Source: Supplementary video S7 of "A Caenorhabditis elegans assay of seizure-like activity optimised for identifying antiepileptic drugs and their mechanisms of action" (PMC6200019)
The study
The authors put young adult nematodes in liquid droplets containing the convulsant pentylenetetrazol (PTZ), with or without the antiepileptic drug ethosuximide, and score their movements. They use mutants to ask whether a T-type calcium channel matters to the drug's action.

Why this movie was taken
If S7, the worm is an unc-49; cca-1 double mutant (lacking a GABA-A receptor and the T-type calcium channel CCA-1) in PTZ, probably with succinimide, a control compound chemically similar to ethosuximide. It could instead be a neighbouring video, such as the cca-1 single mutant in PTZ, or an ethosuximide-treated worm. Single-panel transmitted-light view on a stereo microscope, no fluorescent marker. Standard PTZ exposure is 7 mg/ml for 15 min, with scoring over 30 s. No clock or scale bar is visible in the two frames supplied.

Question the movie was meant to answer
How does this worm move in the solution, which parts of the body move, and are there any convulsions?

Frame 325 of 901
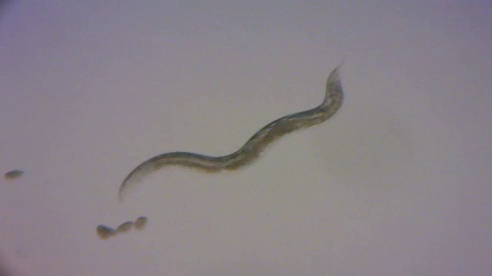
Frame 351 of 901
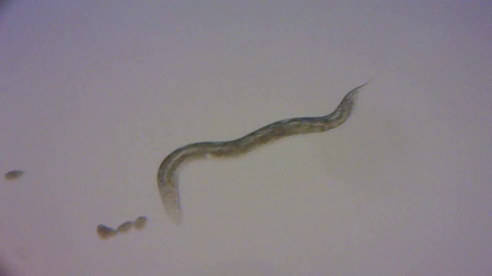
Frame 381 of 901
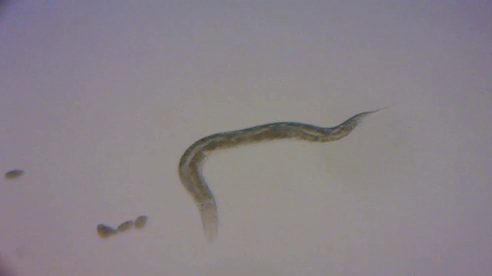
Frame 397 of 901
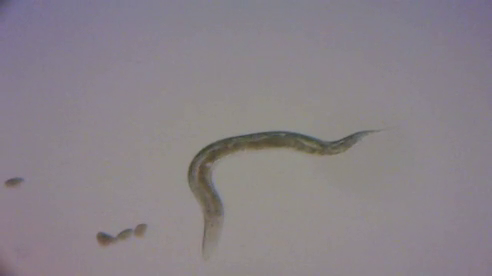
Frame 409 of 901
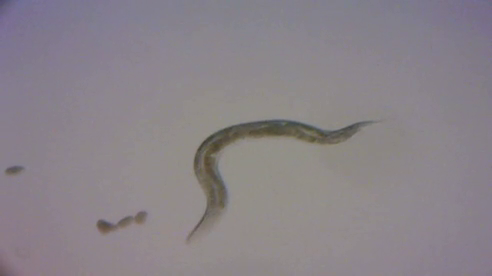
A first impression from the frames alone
Bends on the side opposite the notch die at the notch, while notch-side bends pass and merge into a trunk arch that never reverses. Seen: twice, a bend facing away from the notch travels back from the neck, reaches the notch and flattens there (frames 283-381, and 453-619). Notch-side bends instead move past this level and join the mid-body arch (351-397, and 569-681). The arch behind the notch turns to the notch side at about frame 265-283, is deep by 381, and keeps that sign to frame 901. The bend nearer the tail keeps the opposite sign. The rear half therefore holds a nearly fixed S while the front half alternates. The notes treat fading waves as generally weak posterior drive. A loss that depends on side is more specific. Inference: muscle on the side opposite the notch may not be recruited behind this point, or notch-side muscle there may stay contracted because cross-inhibition is missing. Eggs stiffening the mid-body or contact with the dish could also hold the shape. Only two complete events were seen in one worm.

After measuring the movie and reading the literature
Worm's head waves fade near mid-body
In one probably drug-convulsed worm, bends made at the front fade near mid-body over a rear half that barely moves and stays curved one way; whether bends to one side are specifically lost cannot be told from two cycles.

The key test could not be made. Telling loss of one side's bends from small waves on a curved trunk needs a known resting curvature, more cycles or muscle imaging. My comparison of fall and rise does not decide it, since both share one trough, and a whole-movie comparison went partly against me.

The reader saw bends facing away from a pale mid-body notch die there, while notch-side bends passed into an arch that never reversed. I fitted the midline in every decoded frame and signed curvature by notch side. The notch stayed on one edge, so the worm did not roll.

Both opposing bends (2 of 2) disappear near mid-body, at about frames 331-371 and 571-611. The first, however, was deep at and just behind the notch, its rear edge reaching 0.56 of body length. One of two notch-side bends clearly passes; the second is still near the notch at the end. The arch keeps its sign in frames 381-901, but the same level was bent the other way in frames 1-200.

Swings shrink steeply along the trunk, from about 18-20 at 0.40 to 2-3 at 0.60, over a curve of +4 to +5. Weak drive plus a held posture would make one sign seem to vanish. I put this at about 60%. Of two other movies measured, mmc2 (by file order the unc-49 mutant in PTZ) fades likewise, and mmc6 (by order ethosuximide-treated) does not. The source paper already reports a paralysed posterior, as does PMC7443343 for related mutants.

Against this, the largest swing toward the notch exceeds the largest away at all five rear levels, for example 14.4 against 3.3 at 0.60. Much of that is one early event, ending near frame 281. In mmc2 and mmc6 the two directions are nearly balanced at 0.50-0.60. So lasting notch-side contraction remains possible (about 20%); simple failure of the opposite side is less so, because opposite bends did occur behind the notch.

All six figures were viewed; they plot convulsion incidence, counts and thrashing, not body shape. The supplement is gels. Mechanism, genotype and treatment are untested. What is left as possibly new is a one-way change of rear curvature in one worm. The rest is the known posterior paralysis.

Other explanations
1. Notch-side muscle behind mid-body stays contracted after about frame 281 because cross-inhibition is missing (about 20%). For: toward swings exceed away swings at 5 of 5 rear levels from 0.50 to 0.70; curvature stays positive at 0.60 to the end. Against: the tail region at 0.85 keeps the opposite sign; not seen in mmc2, where swings are balanced; no muscle imaging.
2. Muscle opposite the notch is not recruited behind it (about 8%). For: no strong negative curvature at 0.55-0.70 after frame 381. Against: -6.6 at 0.45 and -5.9 at 0.50 in frames 300-330, and -8.2 at 0.60 in frames 1-200, unless that arch was passive.
3. Eggs or a wide mid-body, or dish contact, holding the shape (about 10% as main cause). For: fading begins near the notch level. Against: the slim mmc2 worm fades at a similar level; BSA was used to prevent sticking; the arch did move in frames 200-300. Contact is not testable here.
4. Tracking or roll artefact (about 2%). Against: notch on one edge throughout; fading stable over 9 smoothing settings.

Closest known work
Nearest: PMC6200019 (opened), anterior activity with a paralysed posterior in unc-49 under PTZ; same front/rear split, no bend-by-side measure.
PMC7443343 (opened): posterior paralysis with repetitive anterior convulsions in dyn-1 in PTZ, head bobbing in unc-25; no curvature in the passages.
PMC7986531 (opened in passages): inhibition is not needed for slow dorsoventral alternation but is for fast; fits slow two-sided front bending; no PTZ in the passages.
PMC6173582 (opened in passages): AS motor neuron inhibition blocks the wave and contracts ventral muscle; a way to get true bias with wave block; optogenetic.
PMC11296113 (opened in passages): unc-49 alleles thrash less; PTZ head-bob counts.
Left as new, unproven: one worm whose rear curvature changed mainly toward the notch side and then stayed.

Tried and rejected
Withdrawn: my argument that near-equal fall and rise rules out side-specific loss; both share one trough and the resting level is unknown. Withdrawn: 'shrink equally in both directions', since whole-movie swings at 0.50-0.70 are larger toward the notch. First midline run joined debris to the head (length jumps to 343 px); masked. Automatic notch detection was noisy (0.37-0.49); read by eye. Body-length spectra gave no treatment-specific head-bob period, so convulsion and treatment identity are unsettled. mmc6 frames 527-645 and some later ones fail because the body loop closes; the call-39 comparison uses only its frames before 527. No abnormal jump or identical consecutive frames.

